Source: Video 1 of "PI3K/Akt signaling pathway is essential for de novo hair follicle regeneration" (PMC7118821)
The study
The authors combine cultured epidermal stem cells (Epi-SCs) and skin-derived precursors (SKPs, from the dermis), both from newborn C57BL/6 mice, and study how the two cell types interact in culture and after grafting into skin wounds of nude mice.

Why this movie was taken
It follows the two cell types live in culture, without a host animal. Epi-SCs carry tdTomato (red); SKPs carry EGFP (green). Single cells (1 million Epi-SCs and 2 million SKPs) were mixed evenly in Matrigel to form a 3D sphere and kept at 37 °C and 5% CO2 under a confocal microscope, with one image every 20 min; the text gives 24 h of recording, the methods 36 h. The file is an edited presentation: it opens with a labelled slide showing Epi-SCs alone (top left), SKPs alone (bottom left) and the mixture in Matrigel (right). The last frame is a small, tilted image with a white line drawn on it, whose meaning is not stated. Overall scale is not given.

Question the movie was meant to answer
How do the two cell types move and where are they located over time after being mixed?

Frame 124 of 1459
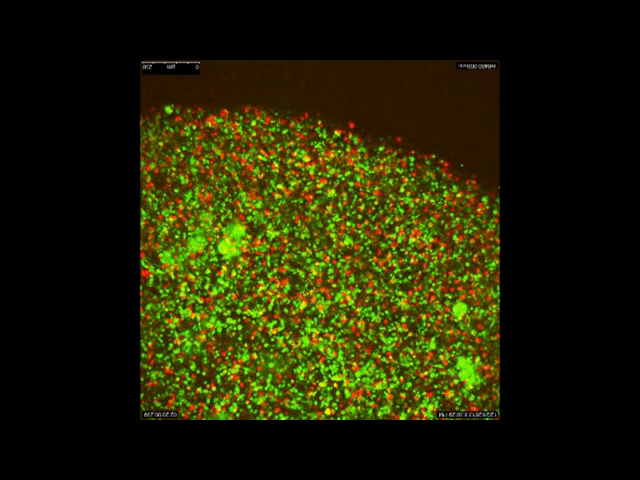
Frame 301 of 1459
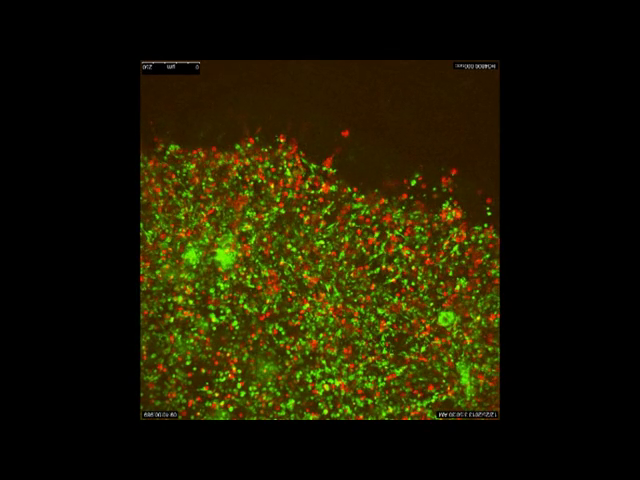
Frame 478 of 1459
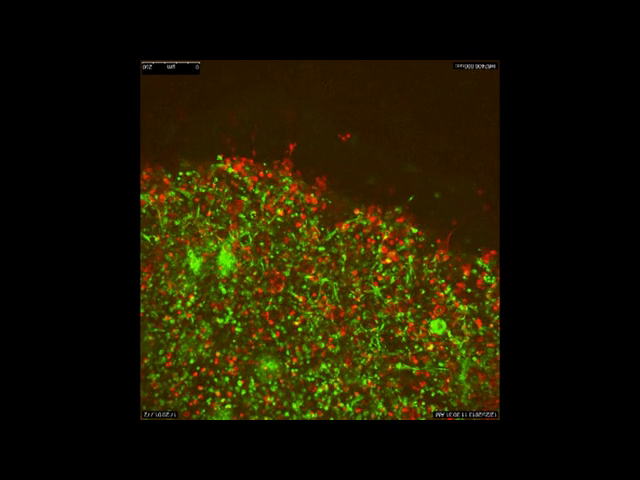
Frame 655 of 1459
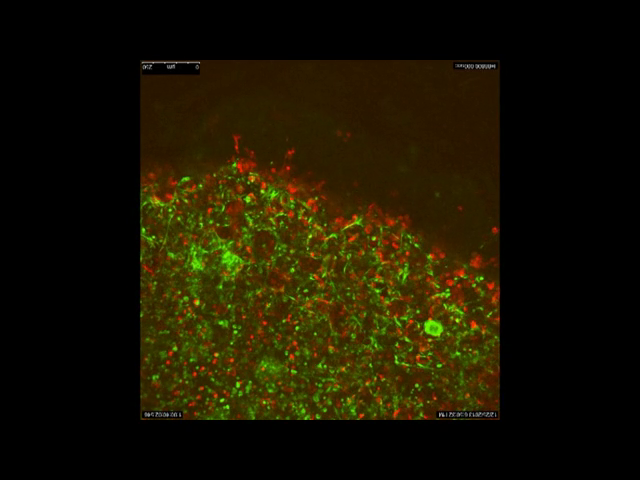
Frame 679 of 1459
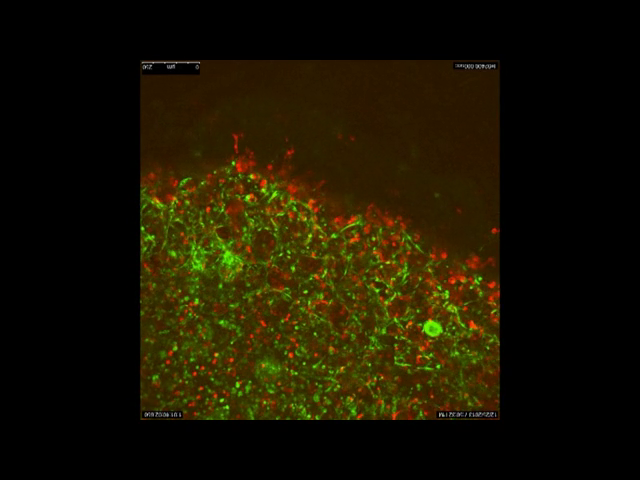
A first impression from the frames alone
Most rim retreat comes before the linked SKP network, not with it. Seen: the rim retreats mainly between frames 124 and 478, when SKPs change from rounded to spindle-shaped and are only beginning to link. By frames 655-682 retreat has nearly stopped, yet the network keeps thickening to frame 1048. Established: mesenchymal cells can compact matrix individually as they spread. Inference: single-cell traction, early gel softening or cell-cell compaction may set the retreat, and the later network may work against a stiffened mass or mainly wrap Epi-SC bodies. A simple account in which a connected SKP network pulls the tissue inward does not fit this order well.

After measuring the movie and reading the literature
Skin-cell gel shrinks before its cell network matures
In the one gel filmed, a mix of epidermal and dermal mouse skin cells pulls its edge inward about 0.3 mm, mostly before 18 hours of recording, while the dermal cells' thick network matures later without pulling the edge further; what does the pulling was not tested.

First, the limits. This is one gel in one plane. No cell-free, single-cell-type or inhibitor gel exists, so what pulls is untested. A check that should favour compaction failed: simulated squeezing should raise visible cell density, but density fell. Cells left the plane, were lost or dimmed, or merged in the count.

What is seen is still clear. Dermal precursors (SKPs) start packed and rounded, mixed with epidermal cells, and the edge of the mass draws inward. The upside-down clock and scale bar give real units. The green rim moves 270 um by 17.2 h (frame 478) and 322 um by 25.7 h, 83% by frame 478; all 8 of 8 sectors had 77-100% of their retreat by then.

This is deformation, not drift. All 10 of 10 tile columns moved inward at 13-25 um/h at 4-10 h and within 2 um/h of zero after 18 h. Motion fades to almost nothing about 1 mm deep. An outside cell pair stayed put while an embedded spheroid moved inward, and an injected gradient was recovered.

Visible SKP linking lags: half-time 24 h against 11.2 h, and retreat came first in 6-7 of 8 sectors depending on threshold. But up to 25.7 h linking and cumulative retreat climb together, so 'not with it' is too strong. My measures do not capture early elongation, though spindle cells are visible by eye. Late thickening is partly display: settings change at frame 682 and brighten to about 740. Linking still rises afterwards.

A new check cuts both ways. Squeezing an early image does not raise linking, so the rise is not a geometric by-product; yet linking does not lastingly rise in the still, deep zone. Network and compaction share a place, if not a time. Traction by single or locally touching SKPs is the simplest inference. A tissue already joined by contacts too fine to see, or gel settling, remains possible. Whether the late network pulls on a stiffened mass or only wraps epidermal clusters cannot be decided.

The source paper shows sorting into two layers and, in passages read, not the retreat. The nearest opened paper already has fast early contraction and a later lattice network in collagen; in fibrin, similar contraction occurs with fewer connections, while condensation on Matrigel has been assigned to cell-cell contraction. What is left as new is a local measurement in this mixed skin gel. Blebbistatin before and after 18 h, with z-stacks and the missing control gels, would decide.

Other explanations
1. Matrigel softening, settling or out-of-plane movement as main cause (about 0.25). For: no density rise, deep signal falls, one plane, no cell-free gel. Against: material inside moves inward in-plane while deep and outside marks stay.
2. A connected SKP tissue pulls from the start through contacts below resolution (about 0.2). For: packed cells at frame 124; linking and cumulative retreat rise together to 25.7 h; linking confined to the compacted zone, and 1-2 of 8 sectors link no later than they retreat. Against: speed is highest when visible linking is low. Not excluded.
3. Epi-SC-driven compaction (about 0.05). For: Epi-SCs are mixed throughout. Against: nothing separates it; no Epi-SC-only gel.
4. Stage drift (<0.02). Against: checks.
5. Order made by display gain (<0.1). For: late rise partly inflated. Against: retreat lies wholly in the first, stable-background acquisition; linking still rises at stable background afterwards.
6. 'Later network works against a stiffened mass' versus 'only wraps Epi-SC bodies': cannot tell. Area change at 30-38 h is mixed, -4 to -5% left interior, up to +17% right rim.

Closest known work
Nearest: PMC6629071 (opened by passages). Same: MSC-filled collagen gels contract sigmoidally, faster at high density; cells round first, processes by day 1, dense lattice network by day 6. Differs: floating collagen, whole-gel area over days, one mesenchymal type, no strain map. Left as new here: local, depth-graded kinetics of one Epi-SC/SKP Matrigel gel set against network growth.
PMC9617469 (opened by passages): MSCs on Matrigel-coated gels condense within 24 h in two steps, migration/adhesion then cell-cell actomyosin contraction. Differs: 2D, and it favours rival 2.
PMC7552779 (opened by passages): corneal fibroblasts in fibrin; TGFb1 and PDGF BB give similar contraction though TGFb1 gives fewer connections. Differs: no epithelium, height at 48 h.
PMC10240816 (opened by passages): skin organoids; blebbistatin-sensitive dermal force drives attachment to epidermal cysts. Differs: no rim compaction or network order in passages read.
PMC7537788 (opened by passages): microgel contraction over time; no cell network in passages read.
PMC6702460, PMC8896258: search results only, not opened.

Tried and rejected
Stage drift: rejected. Tracking bias: rejected by injected gradient. Linking rise as a mere effect of squeezing: not supported; squeezing lowers the index. Density rise as proof of compaction: looked for, came out against, although the simulated rise was detectable. Elongation timing: aspect ratio and ridge index too flat or noisy, so the shape-change half is unmeasured. Two-channel rim detector: unreliable late because of red protrusions and shed cells; it put 17 h retreat at about 93%, the green rim at 83%. Green rim itself dips at 38-41 h from green cells outside. Uniform 1.3-2.2 um/h motion at 26-28 h coincides with the restart and is not read as biology. Searches did not return the organ-bud or mesenchymal-folding papers.

